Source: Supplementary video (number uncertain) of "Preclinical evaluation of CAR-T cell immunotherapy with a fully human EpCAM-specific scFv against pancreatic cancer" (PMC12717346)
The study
The authors build CAR-T cells carrying a fully human antibody fragment against EpCAM, with either a CD28 (28 CAR) or a 4-1BB (BB CAR) costimulatory domain, and test them on human pancreatic cancer cells in flat culture, spheroids, patient-derived organoids and mice.

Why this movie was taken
It belongs to the spheroid killing assays. EpCAM-positive BxPC-3 cells expressing GFP (green; its total intensity is used as a measure of tumour cells) form one spheroid in an ultra-low attachment well, and unlabelled human T cells are added around it. Single panel, bright field with GFP overlay, Incucyte imaging every 4 h; printed clock 0 to 3 days; scale bar 600 µm. The effector cells are probably CAR-T cells; which CAR, the effector-to-target ratio (4:1 or 2:1), and whether the spheroid is BxPC-3 alone or mixed 5:1 with EpCAM-negative hTERT-HPNE cells (their red channel not shown) are unsure.

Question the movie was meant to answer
How do the spheroid, its GFP signal and the surrounding T cells change over three days of co-culture?

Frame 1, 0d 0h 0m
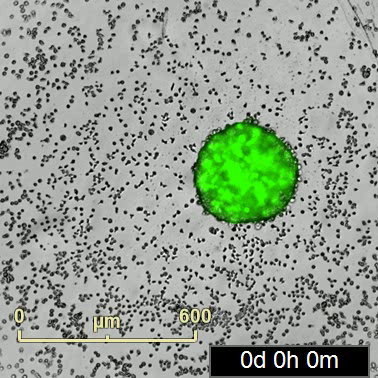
The BxPC-3 carcinoma cells have packed into one compact, nearly round spheroid about 350 µm across, a small tumour model in which T cells must reach the surface and then work inward. These cells carry EpCAM, an epithelial adhesion protein. If the surrounding cells are CAR-T cells, as is probable, the antibody fragment on their receptor binds EpCAM without needing MHC, and signalling through CD3ζ plus CD28 or 4-1BB is known to trigger perforin and granzyme release, cytokine secretion and proliferation. The experiment asks whether that recognition can break down a three-dimensional mass.

At this starting point the tumour looks intact: GFP fills it and its edge is smooth and well defined. A dying cell with a ruptured membrane would leak its GFP, so the strong signal argues for a largely viable mass. The patchiness may reflect uneven expression, cell depth, or unlabelled HPNE cells if the spheroid is mixed. The T cells lie mostly as single cells or small loose groups across the well, some slightly elongated, which suggests motility. Small rounded cells already sit along the spheroid's rim, perhaps first T cell contacts or loosely attached tumour cells, but neither large activation clusters nor tumour damage is evident yet.

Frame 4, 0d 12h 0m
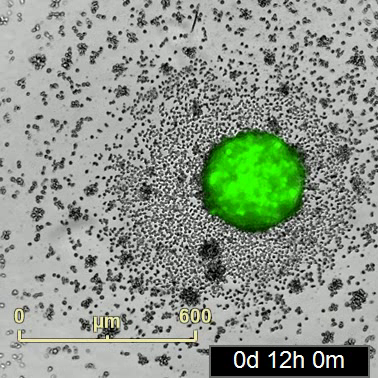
The T cells have gathered around the tumour and clumped, and some have docked on it, but they have not visibly broken it down. By 4 h a dense carpet of them surrounds the spheroid, too soon for division to explain, so most probably settled and slid down the curved well floor, with crawling perhaps adding to it. CAR-T cells that engage their target can recruit others by chemokine signalling (PMC7669268), but similar carpets form by 4 h in companion wells whose tumours survive, so killing isn't needed to explain this one. Compact T cell clumps are already scattered through and around the carpet at 4 h, the larger ones about 80 µm wide. Activated T cells are known to bind one another through LFA-1 and ICAM-1 (PMC6143661), but cells pre-activated during CAR-T manufacture can clump too, so clustering alone does not prove EpCAM recognition.

The tumour keeps its diameter of about 350–360 µm and about 95% of its displayed GFP, so most carcinoma cells probably remain viable. At 8 h a dark T cell clump sits against one flank, and the GFP just inside that flank has dimmed; by 12 h the clump has flattened out of sight and the dim band is wider. T cells are probably coating the surface there; early loss of outer tumour cells is possible but not yet separable from shading.

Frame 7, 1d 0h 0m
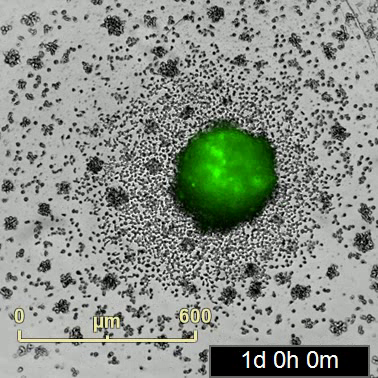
The tumour is now losing GFP while keeping its bulk, which fits T cell killing that has begun but not yet dismantled the mass. The signal falls to about 86% of its starting value at 16 h, 72% at 20 h and 54% at 24 h. The dim band on the flank where a T cell clump had docked widens from 16 h, and by 24 h most of the spheroid is dimmer, with only a few bright patches left, mainly toward the centre and the opposite side. This spread makes real loss of outer tumour cells more likely than it seemed at 12 h, although T cells covering the surface or a focus shift could add to the dimming.

The outline stays near 350–370 µm but turns dark, ragged and slightly angular, probably because T cells are packing onto it. Perforin and granzymes are known to permeabilise and kill targets within hours, so dying cells could leak GFP while their remains stay held in place. T cells may also be filling some of that volume, but entry is not resolved here. Away from the tumour, T cell clumps have become more numerous but not larger: the biggest ones seen at 8–12 h are no longer in view. New clumps are probably assembling from single cells, with proliferation a possible contributor.

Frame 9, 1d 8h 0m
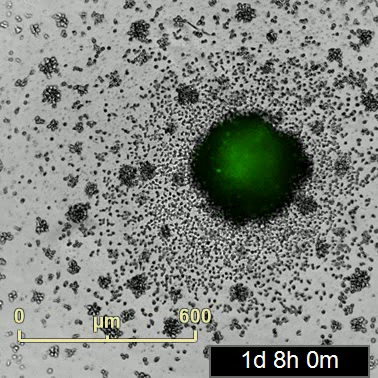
The tumour cells keep losing GFP quickly, while the mass they sit in gets bigger. The signal drops from about 54% of its starting value at 24 h to 36% at 28 h and 21% at 32 h. The absolute loss per interval is no greater than just before 24 h and slightly smaller by 32 h, but the share of the remaining signal lost rises from about a third to about 40%. That split between signal and size fits T cells killing carcinoma cells and building up on and perhaps within their remains. By 32 h the bright patches have faded to a dim central glow surrounded by a broad rim almost without GFP. The mass now spans about 380–420 µm, partly because of a dark, GFP-poor bulge on one flank, probably a T cell clump that has joined it.

The outside-in pattern is what attack from the surface should produce, as perforin and granzymes act only at direct contact. Survivors may remain in the core, though the centre is also the thickest part, and packed T cells could block some light. The nearby T cells stay sharp, so a focus shift is a weaker explanation than before. Size alone is therefore a poor measure of tumour survival here.

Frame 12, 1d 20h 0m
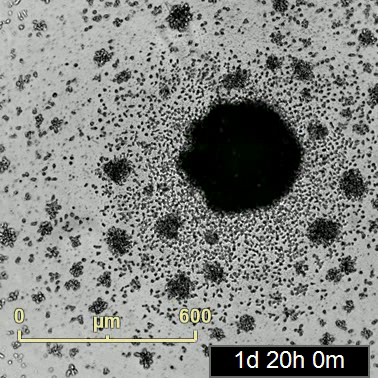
The T cells have now nearly eliminated the GFP-positive tumour population, yet its remains stay together as one dense mass. The central glow contracts and dims at 36 and 40 h, then almost vanishes by 44 h, leaving only faint scattered specks. Because the core goes last, this fits killing that advances inward, and it makes a large group of surviving BxPC-3 cells at the centre less likely. T cells probably penetrated, although none can be followed inside; IFN-γ and TNF, known to diffuse from activated T cells, could help, as could failing nutrition in the core. Light blocked by packed cells may exaggerate the loss, and any GFP-negative cells would go unseen.

The mass still spans about 385–415 µm, so dead cells and debris are probably bound up with accumulated T cells. The flank bulge blends into the outline by 36 h, supporting a joined clump. Nearby T cell clumps become larger and more compact, through merging, proliferation or both.

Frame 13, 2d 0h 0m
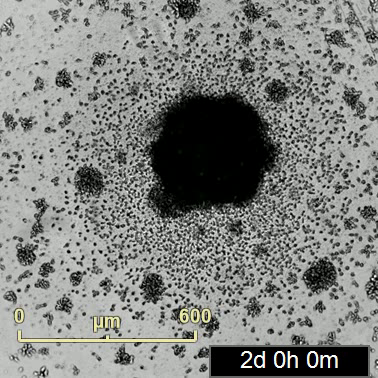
The T cells are now adding whole clumps to the dead or dying mass, while almost no tumour GFP is left to lose. A looser, granular lobe, absent at 44 h, sits on one lower flank, with a smaller bump on the opposite side, and several T cell clumps that lay close to the mass are no longer separate. They probably docked and began merging with it, by sliding down the curved floor, crawling or adhesion; the 4 h gap hides the individual paths, and some may have dispersed. The mass spans about 380–430 µm, little changed apart from these additions, which supports T cell accumulation rather than tumour regrowth.

The last central glow has fallen to background, leaving a few very faint specks that could be isolated BxPC-3 survivors, GFP-containing debris or autofluorescence. GFP-positive killing therefore looks nearly complete, though the opaque mass could hide weak signal. The mass's sideways displacement is mostly a field shift, not migration.

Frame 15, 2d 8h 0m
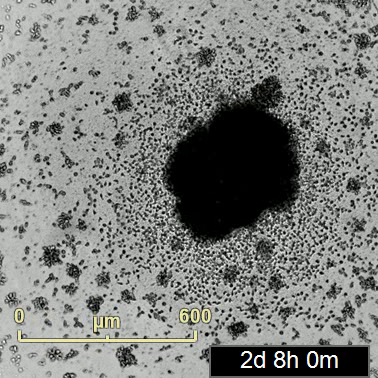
The T cells are enlarging the mass by adding whole clumps to it, with no sign that the tumour is regrowing. By 2d 4h the granular lobe has lost its separate outline and the mass looks like a smooth ovoid. Cell-cell adhesion probably drew the lobe in, although rotation of the mass could also hide it. Three large T cell clumps now lie close to the flanks, and by 2d 8h they are no longer separate. The mass has gained lobes and notches and spans about 450-490 µm, so they have probably fused with it. Another clump, roughly 100 µm wide, now touches the upper edge and looks caught in the act of docking.

Sliding down the curved floor could bring the clumps in, with active crawling a possible contributor. GFP does not recover. A few very faint specks remain, so rare survivors are not excluded. The T cell carpet also stays dense, and proliferation may be helping replenish it, though no divisions are resolved.

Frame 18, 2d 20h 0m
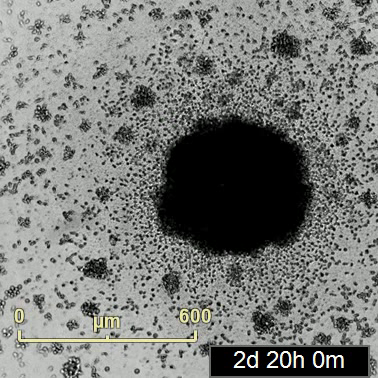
The T cells keep building the mass by fusing with it clump by clump, while the tumour shows no recovery of GFP. The clump docked at the upper edge is no longer separate by 2d 12h, supporting the earlier docking interpretation. By 2d 16h the deep notches have filled and the mass is rounder, probably because adhesion draws the joined clumps together and arriving cells fill the gaps. A T cell clump about 120 µm wide then sits just off one flank. By 2d 20h it is no longer separate and the outline is broader and lobed again, so it has probably fused too. The mass now spans about 460–520 µm.

Settling down the curved floor remains enough to explain these arrivals. T cell division inside could add volume, but the opaque mass hides it. Only one or two barely detectable specks remain, so substantial BxPC-3 regrowth is unlikely, though weak GFP could be masked. The persistent carpet suggests T cells remain plentiful, not necessarily all alive.

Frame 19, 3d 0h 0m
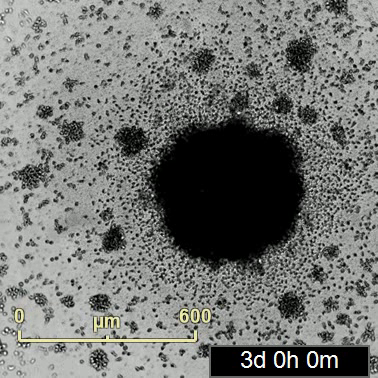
The T cells are consolidating the mass rather than visibly enlarging it: it still spans about 485–525 µm, but the flank lobes have merged into a rounder, more compact body. Cell-cell adhesion probably draws the joined clumps together, with rotation and incoming cells as other possible contributors. The supply continues, as a clump now touches the upper edge, others sit nearby, and one about 110 µm wide lies just off a flank. Two clumps that lay below the mass are no longer there and may have joined it, though the 4 h gap hides their paths.

GFP stays at background apart from one or two barely visible specks, so no BxPC-3 regrowth is detectable by day 3. Over the whole movie, tumour signal nearly vanished while the mass grew by roughly 45% in diameter, most plausibly through T cell accumulation. This fits effective CAR-T killing. In two companion wells from the same study, probably with control T cells, the T cells also carpet the floor and clump, yet the spheroids stay smooth and end with more GFP than they began, about 12% and 43% more. T cell presence, repeated imaging and time in culture therefore do not suffice to erase the signal. Because those wells are not labelled on screen, EpCAM recognition remains the likely cause rather than a demonstrated one.

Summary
CAR-T cells (probably) must reach a compact tumour, recognise EpCAM at its surface and kill inward, mainly through contact-delivered perforin and granzymes. At 0 h, BxPC-3 cells form a GFP-filled spheroid about 350 µm across among scattered T cells. By 4 h T cells carpet the surrounding floor, probably by sliding down the curved well, and have already formed clumps. One clump sits against a flank at 8 h, where GFP first dims, though the tumour still holds about 95% of its signal at 12 h. The dimming spreads from that flank, leaving patches mainly near the centre at 24 h (about 54%). Loss is steepest between about 20 and 28 h, and only about 1% remains by 44 h, with the core last, which fits outside-in killing. The remains do not disperse. T cells probably pack onto and perhaps into them, and from 2 d whole T cell clumps disappear beside the mass as it gains lobes, so they probably fuse with it. By 3 d it is a rounder body of about 485–525 µm, without detectable GFP recovery.

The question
The movie answers the descriptive question clearly. GFP fills the spheroid at 0 h, is dimmer and patchy at 24 h, nearly gone at 44 h and at background by 3 d. The mass persists and widens by about 45%, while T cells change from scattered cells into a dense carpet and clumps that appear to join it (docking at 2d 8h). It answers only partly whether CAR-T cells killed the tumour: killing is the best explanation, but the opaque mass may hide GFP, and no death marker is shown. Two companion wells, probably with control T cells, strengthen that reading: T cells carpet and clump there too, but the spheroids end with about 12% and 43% more GFP and stay smooth. As their condition is not printed on screen, the comparison supports EpCAM dependence without proving it. This movie cannot compare CD28 with 4-1BB or reveal the fate of any HPNE cells.

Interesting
First, the mass grows most after GFP is nearly gone. If roughly spherical, its volume rises about threefold, so size would misreport tumour survival. I am confident of the mismatch, and moderately confident that T cells fill the added volume. Labelled T cells, cleared spheroids and sections stained for CD3, keratin and cleaved caspase-3 would test this.

Second, T cell clumps form away from the tumour by 4 h and persist after GFP loss. Clumps also appear in the two companion wells without killing, so clumping alone is not a sign of killing; what sets this well apart is that the clumps seem to join a mass that has lost its GFP. Prior activation, simple adhesion or cytokines could drive the clumping. Sliding could bring clumps in, but so could homotypic chemokine signalling, which makes CAR-T cells converge on engaged targets (PMC7669268); confidence in any one is low. T cells alone, EpCAM-knockout spheroids, LFA-1 blockade, chemokine receptor blockade and a division dye would separate these.

Third, central GFP disappears last, fading from about 21% of the total at 32 h to about 1% at 44 h. T cell entry, diffusing cytokines or core starvation could contribute; IFN-γ from CD4+ CAR-T cells is known to kill sensitive tumour cells at a distance (PMC10368531). I am moderately confident of the inward order, but not of the mechanism. Light-sheet imaging with a death reporter, perforin inhibition and IFN-γ/TNF blockade would distinguish them.

